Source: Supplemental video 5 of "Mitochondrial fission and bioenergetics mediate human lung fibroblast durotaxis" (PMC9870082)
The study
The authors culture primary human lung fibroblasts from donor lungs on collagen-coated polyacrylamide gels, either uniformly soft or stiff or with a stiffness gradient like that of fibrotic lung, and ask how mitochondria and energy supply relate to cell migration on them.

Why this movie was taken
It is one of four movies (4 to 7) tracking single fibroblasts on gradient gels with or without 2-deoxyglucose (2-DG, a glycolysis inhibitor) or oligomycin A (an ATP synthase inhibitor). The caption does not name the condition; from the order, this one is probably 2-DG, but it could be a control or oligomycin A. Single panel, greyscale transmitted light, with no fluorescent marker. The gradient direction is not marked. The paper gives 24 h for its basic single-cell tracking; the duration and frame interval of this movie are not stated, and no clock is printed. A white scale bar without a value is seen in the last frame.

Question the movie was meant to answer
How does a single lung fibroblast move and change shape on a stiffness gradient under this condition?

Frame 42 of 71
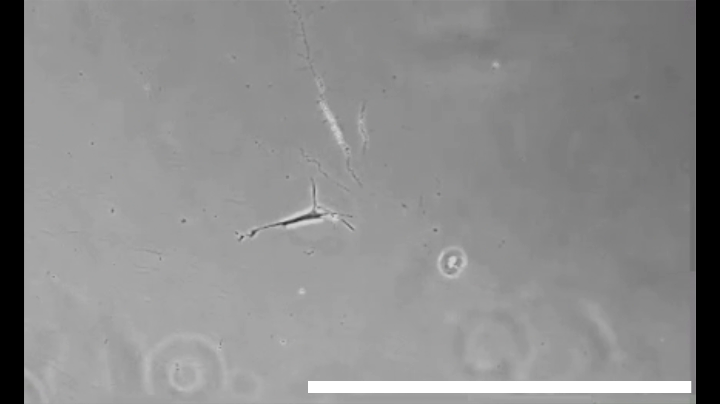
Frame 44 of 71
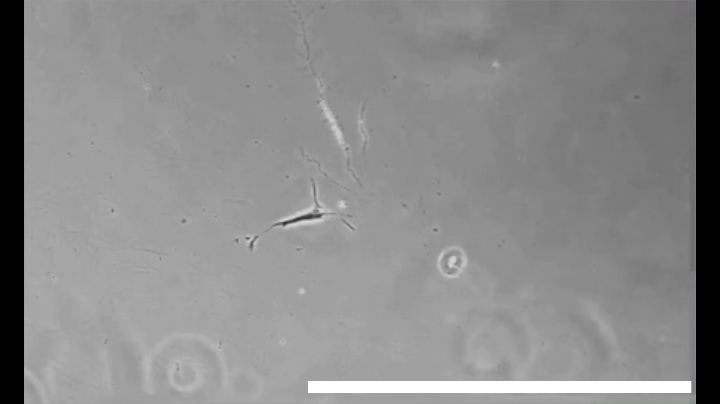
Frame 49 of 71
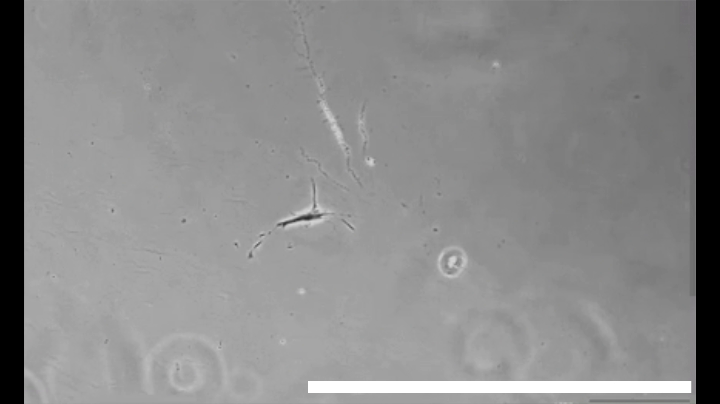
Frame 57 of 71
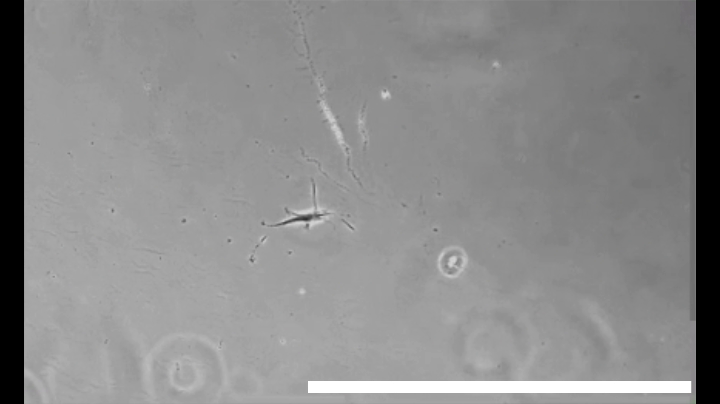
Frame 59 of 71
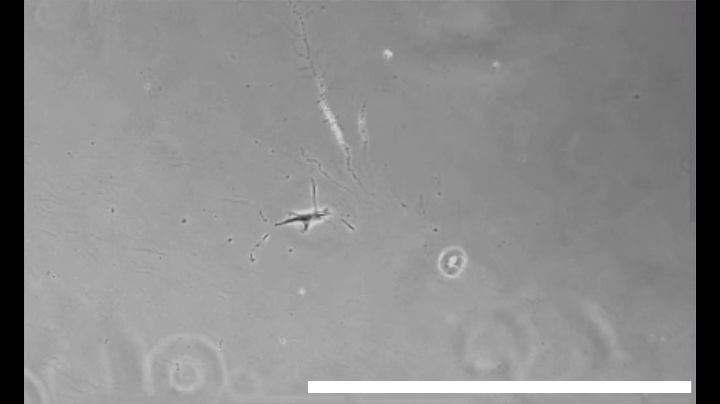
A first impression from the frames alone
A refractile body leaves the right arm and travels steadily away. Seen: a bright, granular patch lies against the right arm in the early images, up to about frame 42. At frame 44 it is gone from there, and a similar bright body lies between the right and upper arms. It then moves on in each new image (about frames 49, 53, 57, 59 and 63), staying compact and heading the same general way past the small neighbour, and is gone by frame 67. The notes do not mention it. Inference: it could be a large shed bleb or vesicle, an apoptotic body, a small motile cell that had been resting on the arm, or floating debris. Its compact outline and consistent heading favour crawling or slow carriage near the surface. Another bright speck appears only around frames 17 to 19, so passing debris is a real alternative.

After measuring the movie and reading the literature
A round body leaves a fibroblast's arm
In one movie, a bright body about as wide as a rounded-up cell sits against one arm of a lung fibroblast for more than half the movie, then appears to come off and move at about 1 micrometre per minute out of view; it may be a dead cell, debris or a stray live cell, and the movie cannot say which.

What the body is, and what moves it, was not tested and cannot be from this movie: there is no marker, no viability dye, no flow measurement, and only one example.

What is seen: a fibroblast on a soft-to-stiff gel has a bright granular body tucked against its right arm in 11 of 11 distinct images to frame 40. It is not halo: at frame 44 the brightness there falls while the arm remains, and a compact body appears 16 px away. The body is found in 6 of 6 following images, passes the small neighbour, and is gone when one more step would take it out of view. That it is the same object across the gap from frame 40 to 44 is inferred.

Two facts change the reading. The file repeats images, so there are only about 19 time points. And Supplemental Figure 8 prints this field under oligomycin, with a 1000 um bar. Scale and span are supported by video 1, where I measure 228 um against the paper's 231 um. The body is then about 27 um wide and covers about 0.5 to 1.7 um per minute. That is the size of a rounded cell, far larger than migrasomes or apoptotic bodies, so a shed vesicle is unlikely.

Its steady focus argues against free suspension; the one clear floating object shows in a single image. Its smooth curve, shifting notches and lack of protrusions suit a corpse or debris rolling on the gel. Several measurements speak against that: fairly even steps, a 44% rise in summed brightness while moving, and a small fragment nearby that moves another way. One neighbour in video 1 rounds up into a similar body, but it is larger and does not travel. A live stray cell fits nearly as well. Passage 6 to 10 cultures should hold few macrophages, by analogy with synovial explants. The course runs mainly across the drawn gradient, which does not suit durotaxis.

No similar traveller occurs in 0 of 5 other movies. The source text and figures that I looked at do not mention it. I put a passively moved corpse or debris at about 48% and a live stray cell at 40%. The case stays undecided and of low interest. The useful by-product is that this movie shows oligomycin A, not 2-DG. A nuclear dye, a viability dye, CD45 and imaging every minute would settle it.

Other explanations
1. Live round motile cell (leukocyte or poorly spread cell) resting on the arm, then crawling: about 40%. For: cell size, surface focus, fairly even speed near 1 um/min, persistent heading. Against: no visible leading edge or tail; about 13 h (inferred) nearly still first; explant fibroblasts at passage 6-10, serum-starved, when macrophages should be rare by analogy with synovial cultures that lost them by passage 5. Heading is mainly across the gradient drawn in Supplemental Figure 8.
2. Freely suspended debris: about 6%. Against: in focus for over 500 um; the one clear passer-by, a doublet near (165,54), shows in one distinct image, frames 17-19.
3. Shed bleb, vesicle, migrasome or apoptotic body of this fibroblast: about 5%. Against: present from the first image; about 27 um against several um for migrasomes and 1-5 um for apoptotic bodies.
4. Halo, drift or compression artefact: about 1%. A different body arriving at frame 44 just as the patch vanishes is not strictly excluded, since the link rests on one gap between images.

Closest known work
Nearest opened: PMC12528690 (passages): apoptotic adherent cells round, retract and detach. Same: a rounded dying cell leaving its site. Differs: markers used, apoptotic bodies 1-5 um and footprint vesicles about 2 um, no slow travel along a gel seen in the passages. What is left as new is only one unidentified example of slow travel after release, with no mechanism.
PMC4820904 (opened, passages): explant-derived synovial cultures hold macrophages at passage 1 and not at passage 5; bears on the stray-cell rival; other tissue, no motility.
PMC9950420 (opened, passages): migrasomes grow to several um on retraction fibres; much smaller.
Not opened, abstract only: PMC7461560 (fibroblasts attach to and take up apoptotic melanocytes; here no uptake is seen), PMC11643633 (T cells and neutrophils durotax under confinement; here identity unknown and motion mainly across the gradient), PMC5430127 (stiffness and lung fibroblast migration).

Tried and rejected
Halo reading of the early patch: rejected by its loss at frame 44 while the arm stays. Whole-field drift: rejected by the fixed speck. Focus change: no trend in sharpness. My first automatic measurement missed the body at frame 44 because background was badly sampled; redone by subtracting later images. My earlier wording that size and brightness were constant was too strong (area 74 to 96 px, summed brightness +44%). A flow test with loose objects was inconclusive: the one fragment followed moved another way. Tests that cannot be run here: nuclear, viability or CD45 stain; fast imaging; bead flow. Searches for cytoplasmic fragments, macrophage speed and debris transport gave no direct match.

